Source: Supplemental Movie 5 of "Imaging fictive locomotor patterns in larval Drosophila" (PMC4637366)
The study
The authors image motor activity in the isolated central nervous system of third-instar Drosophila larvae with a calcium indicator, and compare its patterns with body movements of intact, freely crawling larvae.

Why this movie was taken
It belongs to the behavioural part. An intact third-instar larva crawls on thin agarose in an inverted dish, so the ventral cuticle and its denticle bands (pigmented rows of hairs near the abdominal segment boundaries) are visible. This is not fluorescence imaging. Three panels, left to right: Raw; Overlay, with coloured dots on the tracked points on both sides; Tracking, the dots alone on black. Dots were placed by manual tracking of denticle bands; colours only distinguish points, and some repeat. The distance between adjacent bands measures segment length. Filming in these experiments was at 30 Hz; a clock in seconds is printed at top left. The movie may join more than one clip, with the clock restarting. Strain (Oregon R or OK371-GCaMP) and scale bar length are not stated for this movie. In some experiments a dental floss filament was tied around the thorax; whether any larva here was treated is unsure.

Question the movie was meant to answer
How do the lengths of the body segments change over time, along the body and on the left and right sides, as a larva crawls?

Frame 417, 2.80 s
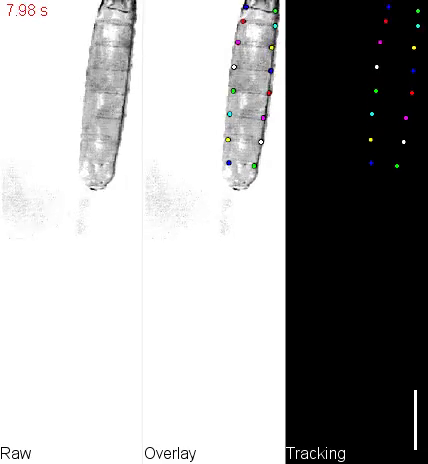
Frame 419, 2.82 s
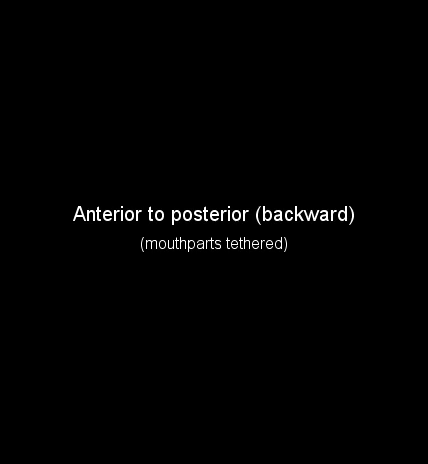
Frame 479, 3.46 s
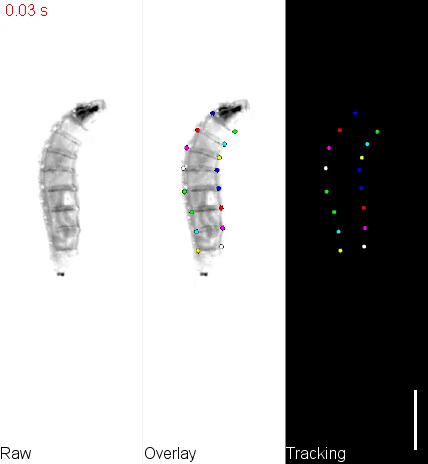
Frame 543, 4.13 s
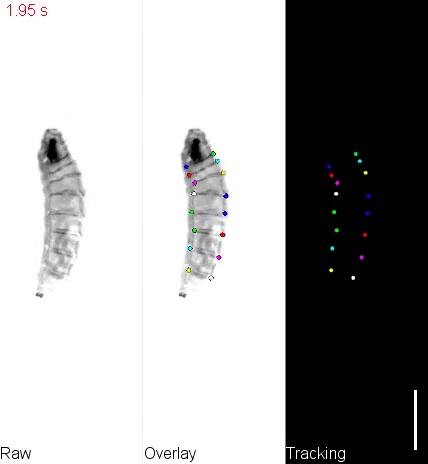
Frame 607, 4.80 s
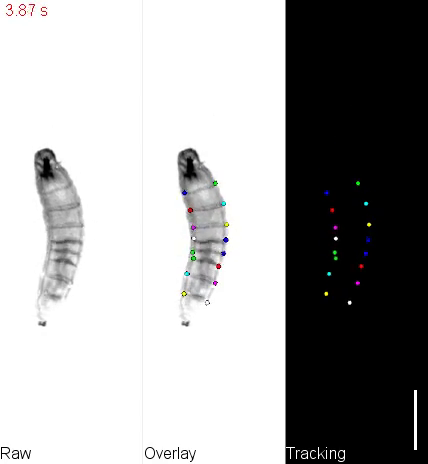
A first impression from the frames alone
The mouth tip stays fixed through the first backward wave, then lets go, and the bend switches sides at the same time. Seen: the hooked mouth tip shifts slightly sideways early on. It then stays at the same place at 0.57, 0.99 and 1.41 s while a whole wave passes and the tail steps back. By 1.83 s the head is free, withdrawn and straightened, and by 1.95 s the front bends to the opposite side. The body is longest at 1.41 s, longer than at any later sampled time, as if stretched between a fixed head and a retreating tail. In later cycles the head draws back every stroke. Inference: the mouth hooks or tether held the head during wave one and then released or went slack, so wave one and later waves differ mechanically. This refines the summary's statement that the tether did not fix the head. The bend could partly be passive at first and self-generated later.

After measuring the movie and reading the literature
The head pauses and lets go every stroke
In this one tethered fly larva crawling backward, the head stayed still while the tail stepped back and was then drawn back in 3 of 3 filmed strokes, so the hold in the first stroke is not a one-off.

What holds the head could not be tested: the movie shows no force, no tether tension and no untethered backward bout.

The first reader saw the mouth of a backward-crawling larva stay still through one wave and then let go, and proposed that a tether or the mouth hooks held it in that stroke only. The hold is real. After a 16-pixel sideways slide in the first 0.4 s, the tip stays within about 1 pixel sideways and 5 lengthwise from 0.39 to 1.35 s while the tail moves back 20 pixels.

It is not special to wave one. The head holds while the tail steps in 3 of 3 strokes, each hold further back, and is then withdrawn 37, 30 and 25 pixels, the last cut by the end of the clip. That is the reader's own refuting result. Abdominal length peaks at 141, 138 and 141 pixels, so the abdomen was not stretched more in stroke one. The forward clip, not labelled as tethered, has six head pauses, so pausing heads do not need a tether. Against this, stroke one has a longer lateral hold, a much larger sideways swing and a midline about 3% longer, so some tether pull is not excluded.

The side change is real but happened once. Release begins at about 1.4 s and the front crosses straight at about 1.77 s, so they are not simultaneous; the rear had changed side at about 1.2 s, during the hold. The front then passes straight to the other side, with the left of A3 far shorter than the right. An asymmetric start of wave two fits better than passive recoil; that is inference. The source paper reports asymmetry in 63% of backward waves and plots left-right differences in Fig. 9C.

I had thought that bending was confined to the head-off phase. The test did not establish this: the bend measure that includes the tip gave p 0.02 but is partly circular, and the independent measures gave p 0.12-0.19.

The card says 'mouthparts tethered' and the Methods describe floss around the thorax. A frayed tuft travels with the neck, unidentified. Fig. 7E shows the head level through a backward wave, but frames may be aligned. Travelling anchors and mouth-hook detachment in head sweeps are described, as is asymmetric front contraction in turns. What remains is the timing of head stance in one larva, ordinary mechanics and of low interest.

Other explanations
(1) A taut tether held the head in wave 1, then slackened or slipped. For: 'mouthparts tethered' on the card; the longer lateral hold, large swing and 3% longer midline of stroke 1. Against: holds recur in strokes 2 and 3, about 27 and 51 px further back; A1-A7 is not longer; a frayed tuft beside the neck moves with the larva, though it is not identified as floss. About 12%. A tether whose pull adds to an ordinary stance is not excluded.

(2) Passive recoil of a bent body caused the side change. For: release comes first, by about 0.4 s. Against: the front passes straight to -20 (tip) or -33 deg (dots) and is still bent that way at the clip end (-17 deg, both measures). About 8% as main cause; no passive test was possible.

(3) Tracking or display artefact. Against: tip, mouthpart and the authors' dots agree on the sequence; no repeated frames. The first spiracle tracker failed on two frames (4.53-4.59 s) and was replaced. Under 2%.

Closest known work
Nearest: PMC4637366 (source, opened). Same: floss-induced backward waves, left-right lengths, asymmetry in most backward waves. Differs: head not tracked. Left as new: only the head's hold-and-release timing in one larva.

PMC11265794 (opened, passages): forward and backward waves with denticle feet as travelling anchors; mouth hooks detach or drag and replant in head sweeps. Differs: no backward head stance in the passages read.

PMC3156121 (opened, passages): head sweeps by asymmetric contraction of anterior segments; differs in forward crawling and turns.

PMC3616270 (opened, passages): backward waves in first instars; head and thorax excluded.

PMC9199175 (opened, passages): head and tail coupled as a piston, forward crawling.

PMC6097840, PMC6572865, PMC7605633, PMC13006524 (opened, keyword passages): nothing found on head stance in backward strokes.

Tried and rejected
Hold unique to wave 1: rejected, 3 of 3 strokes. Overstretch: rejected for A1-A7, about 3% in whole midline. Simultaneous release and side change: about 0.4 s apart. Bend confined to head-off phases, kept in my first draft: not established, independent measures p 0.12-0.19, and over the broad hold of stroke 1 the dot-only bend still changed 7 deg. Different timing of wave 1: A1-A7 delay 0.60 against 0.72 s with three waves and a 0.06 s step, undecided. Tether in the image: undecidable. S6 and S4: no backward crawling in the sheets viewed.

